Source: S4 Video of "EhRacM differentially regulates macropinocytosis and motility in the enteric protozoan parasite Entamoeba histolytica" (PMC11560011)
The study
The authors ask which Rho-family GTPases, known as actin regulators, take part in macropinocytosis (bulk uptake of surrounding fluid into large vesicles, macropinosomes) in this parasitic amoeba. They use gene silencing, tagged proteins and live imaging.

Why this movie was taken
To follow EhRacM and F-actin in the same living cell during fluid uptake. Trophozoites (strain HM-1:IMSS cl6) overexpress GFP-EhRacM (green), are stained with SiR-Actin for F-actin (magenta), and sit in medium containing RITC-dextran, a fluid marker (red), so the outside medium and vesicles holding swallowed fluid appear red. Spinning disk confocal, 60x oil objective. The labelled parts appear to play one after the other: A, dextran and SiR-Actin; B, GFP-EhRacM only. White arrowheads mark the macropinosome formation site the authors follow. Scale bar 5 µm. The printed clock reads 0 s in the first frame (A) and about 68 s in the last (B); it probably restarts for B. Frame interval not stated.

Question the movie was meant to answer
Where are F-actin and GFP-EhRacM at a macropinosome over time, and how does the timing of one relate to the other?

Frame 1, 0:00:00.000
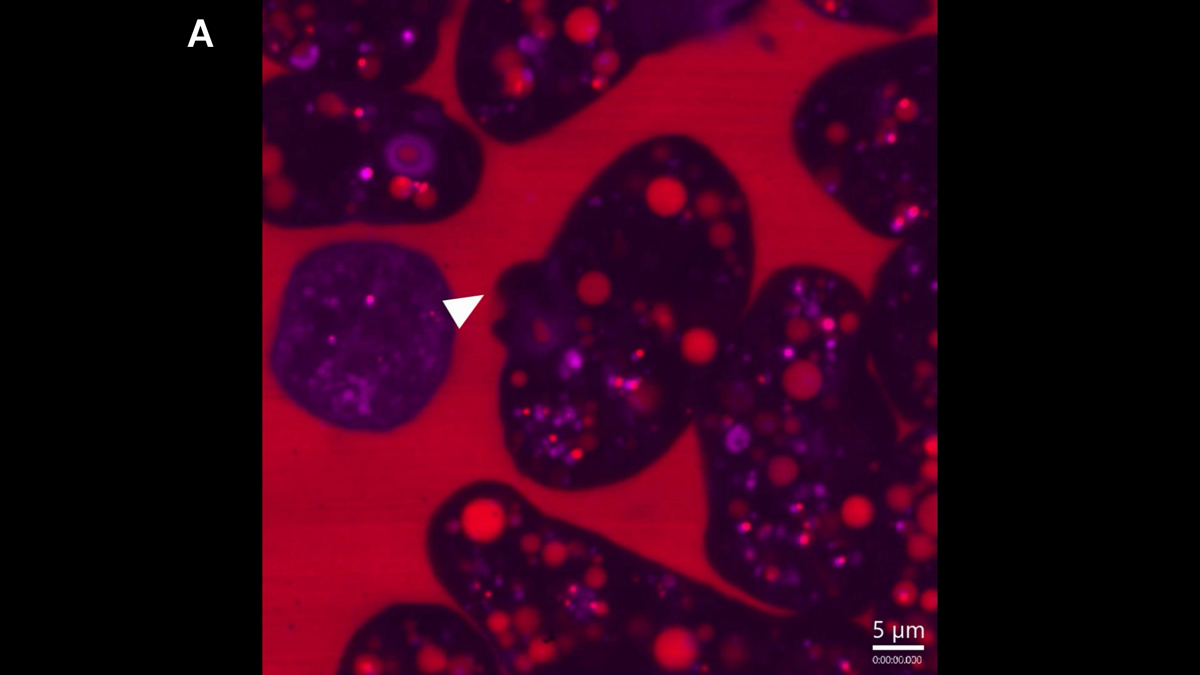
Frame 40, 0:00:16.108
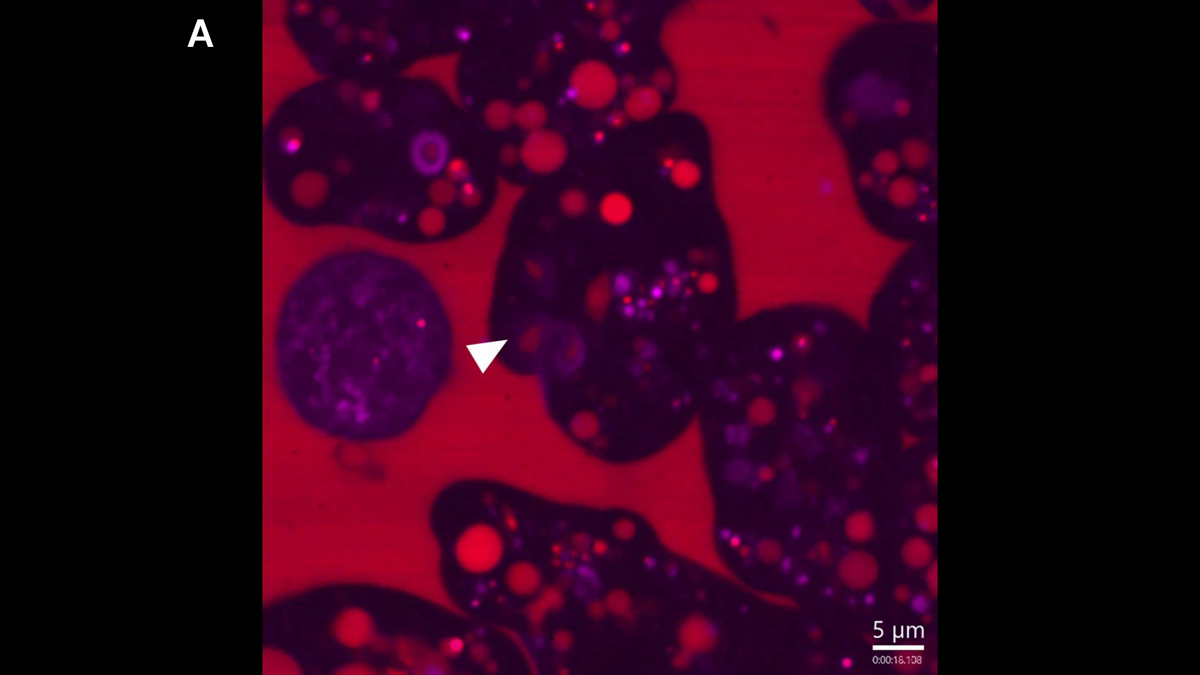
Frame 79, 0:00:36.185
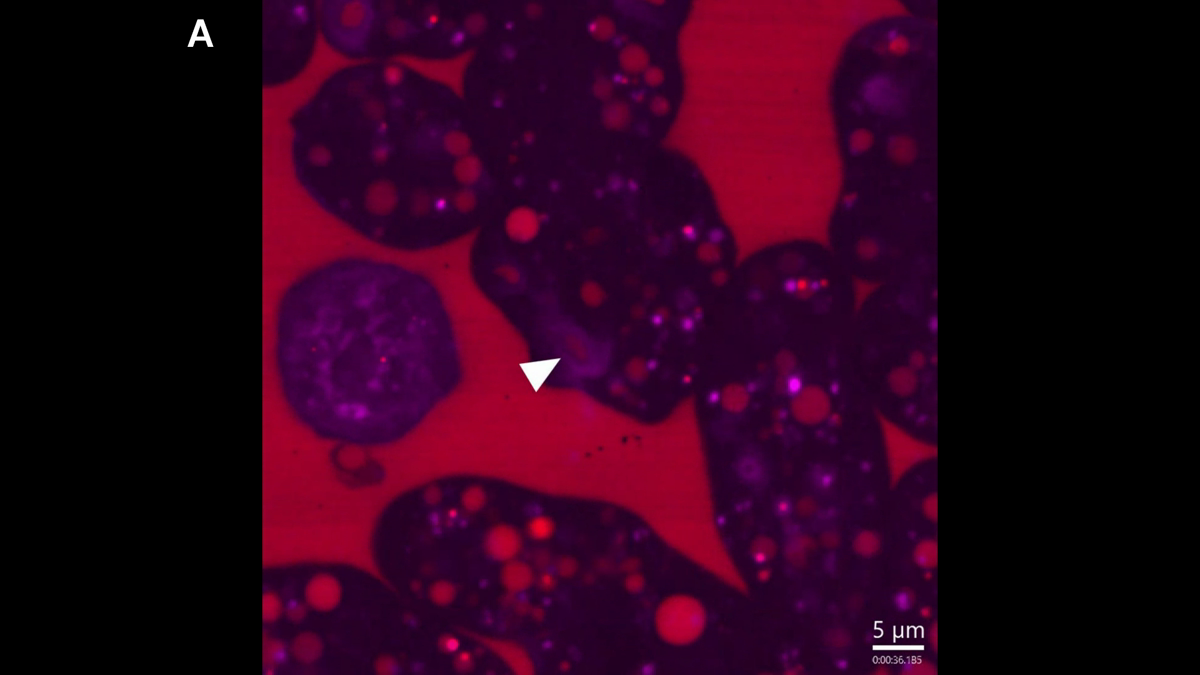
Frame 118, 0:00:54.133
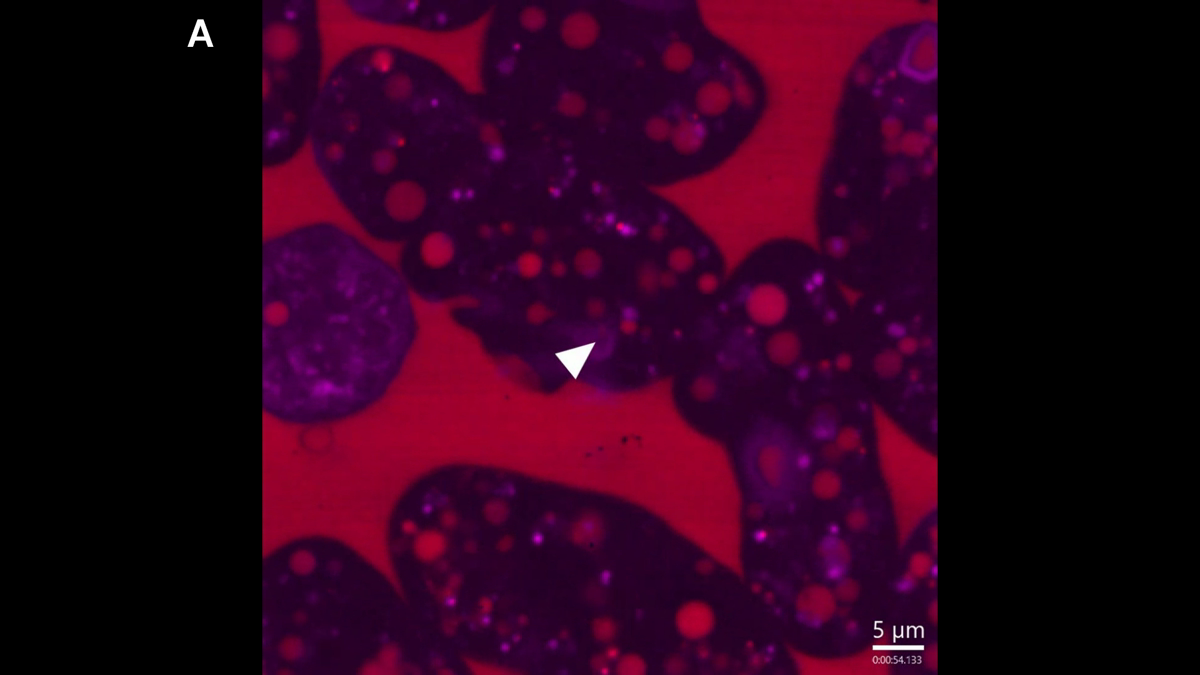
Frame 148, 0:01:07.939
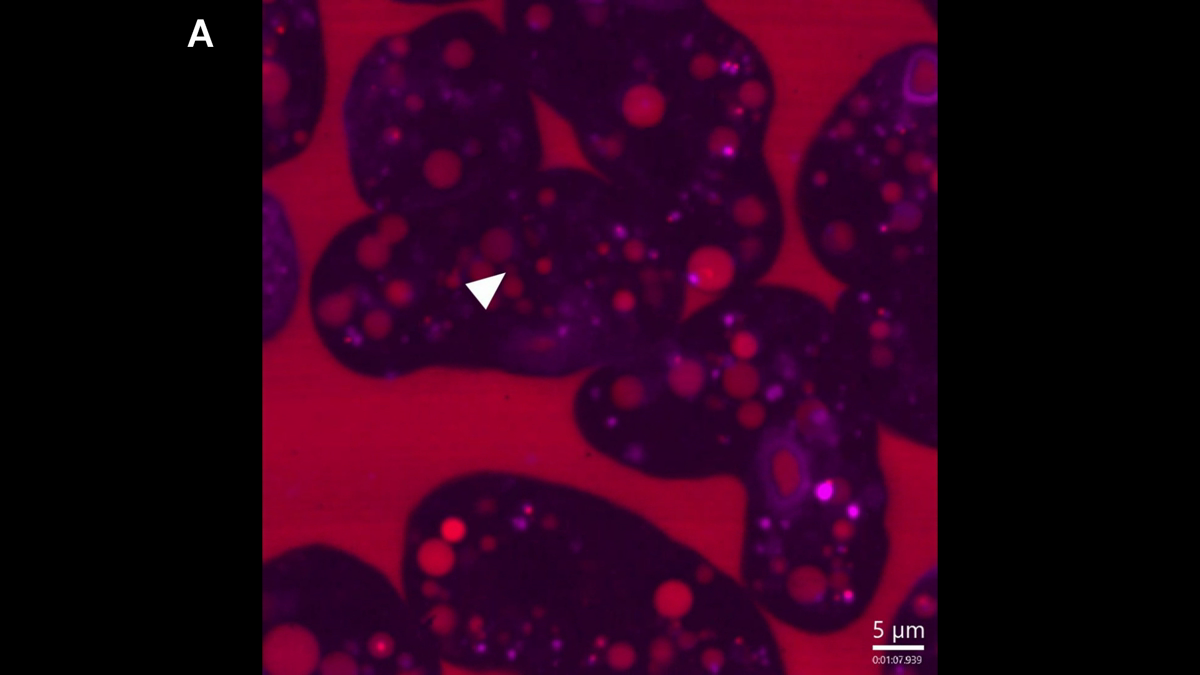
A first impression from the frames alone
A macropinosome slips out through the weak side of its actin coat, and the empty coat merges with its neighbour's cuff. Seen: SiR-Actin forms an asymmetric ring around the deeper dextran pocket. From about 22 s the lumen bulges out of the thin end, passes through a dumb-bell shape and is bare by about 28 s. The actin crescent stays in place and joins the haze around the arrowed pocket. Established: in human cells, new macropinosomes squeeze through gaps in their actin coat and leave it behind (PMC8590015). Inference: in this amoeba coat removal may be mechanical exit rather than disassembly all round, with F-actin passed to the next gulp. So a timed 'coat loss' would report escape, and part of a vesicle's cuff may not be its own assembly.

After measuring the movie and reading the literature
Amoeba's fluid vesicle slips out of actin shell
In one filmed amoeba, and in still pictures of a second, a freshly swallowed droplet of fluid came out of one side of its actin shell and left the shell behind, instead of the shell dissolving evenly around it.

The decisive tests (z-stacks with a membrane marker, many vesicles, photoconvertible actin, inhibitors) cannot be run on these data, so the case is descriptive.

Entamoeba trophozoites drink by closing actin-lined cups into macropinosomes that carry an F-actin coat for about a minute. The source paper, and an earlier actin-HaloTag study, describe the coat as dissociating. Does it dissolve around the vesicle, or does the vesicle leave it?

In S4 Video the vesicle just deeper than the arrowed pocket has a crescent-shaped lumen in a lopsided actin ring until about 21 s. At 22.3 s a small dextran bud appears beyond the actin. It grows image by image, the lumen passes through a dumb-bell at 25 s, and by 26-28 s it lies outside. The bud carries little actin from the start while the part inside stays coated. The vesicle gets larger, rounder and brighter, so it did not leave the focal plane; GFP shows the same shapes as a dark hole. The crescent is slightly brighter for several seconds afterward. Even dissolution is a poor account of this event.

Measurements against a simple exit: in-plane dextran triples, the coated part does not shrink until 25 s, and the bud leaves near, not in, the thinnest sector. A bare endosome that fused and drained the lumen remains possible, though none is visible one image earlier.

The hand-over of the empty coat is not shown. The crescent ends as the inner wall of the arrowed pocket's actin, but both pockets shared an actin sheet from about 7 s, patch actin keeps rising, and the brightest part shifts about 1.2 um.

Count: 2 clear exits among 8 coated vesicles viewed, one here and one in S12 Fig, from another cell, where a fully coated vesicle stretches, becomes pear-shaped and emerges bare beside lasting actin. The rest stay coated or are unresolved, and one ends as a fading actin disc, a possible counter-case. Fig 8's 'dissociation' maps to frame 127, where a small vesicle lies just past an actin blob, but focus confounds it.

Human macropinosomes are known to squeeze through gaps and leave their coats behind. I found no report of it in an amoeba. This is a new case of a known kind; its use is a caution that single-plane 'coat loss' times may be exit times. Frequency, force and the influence of filament-stabilising SiR-Actin remain untested.

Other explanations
(1) Fusion and draining: a small bare endosome docks at frame 49, fuses, and the coated lumen drains into it. For: bud nearly separate at frames 49-52, coated part not shrinking until 55, in-plane dextran triples. Against: nothing at that spot at frame 46 in dextran or GFP, and the bud starts tiny and grows each image. About 18%. The fluid would still leave a persisting coat.
(2) Even dissolution plus drift out of plane. For this vesicle, against: it gets brighter and larger, the coat stays, bare and coated parts coexist. About 4%. Not excluded for the other vesicles.
(3) The crescent always belonged to a cup shared with the arrowed pocket. For: horseshoe actin from about frame 16. Against as a full account: at frame 1 the deeper lumen already has its own ring. It undercuts hand-over, not exit; about 50% for that part.
(4) SiR-Actin stabilises coats and favours exit. Not excluded; PMC13327543 reports no significant effect on uptake, which does not test coat fate.
(5) Display or splice artefact. Held frames are regular, no jump, two channels agree. Under 1%.

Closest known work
Nearest: PMC8590015 (opened), human cells: gaps in the Lifeact/FilaminA coat, vesicles squeezed through, coat left behind, then round and endosomal. Same process. What is left as new is the organism and the coat lying against a second forming vesicle. PMC5986921 (opened), E. histolytica actin-HaloTag: macropinosomes fully covered, move until actin 'disappeared', actin 'detaches' after 50-60 s; no gap or exit in the passages read. PMC13327543 (passages): calls it coat disassembly about 60 s after closure. PMC8980073 (abstract only): Dictyostelium Rab5-to-Rab7 step. No amoeba coat-exit paper was found in searches 15, 16, 17, 33, 34, which match titles and abstracts only.

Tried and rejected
Even-dissolution control in other coated vesicles: none uncoats cleanly in plane; one ends as a fading actin disc, a possible counter-case. Actin conservation to prove hand-over: patch sum rises throughout, and the arrow mask and box change, so hand-over is not shown. Dextran conservation: failed, total triples. Exit through the thinnest sector: only approximate. Arrowed vesicle as a repeat: not counted, focus and size change. GFP-EhRacM rim gain after exit: rim/cytoplasm ratio 0.92-0.97 before and 0.92-0.96 after, through frame 82; no recruitment seen within about 14 s, but this measure was not validated on a visible positive.

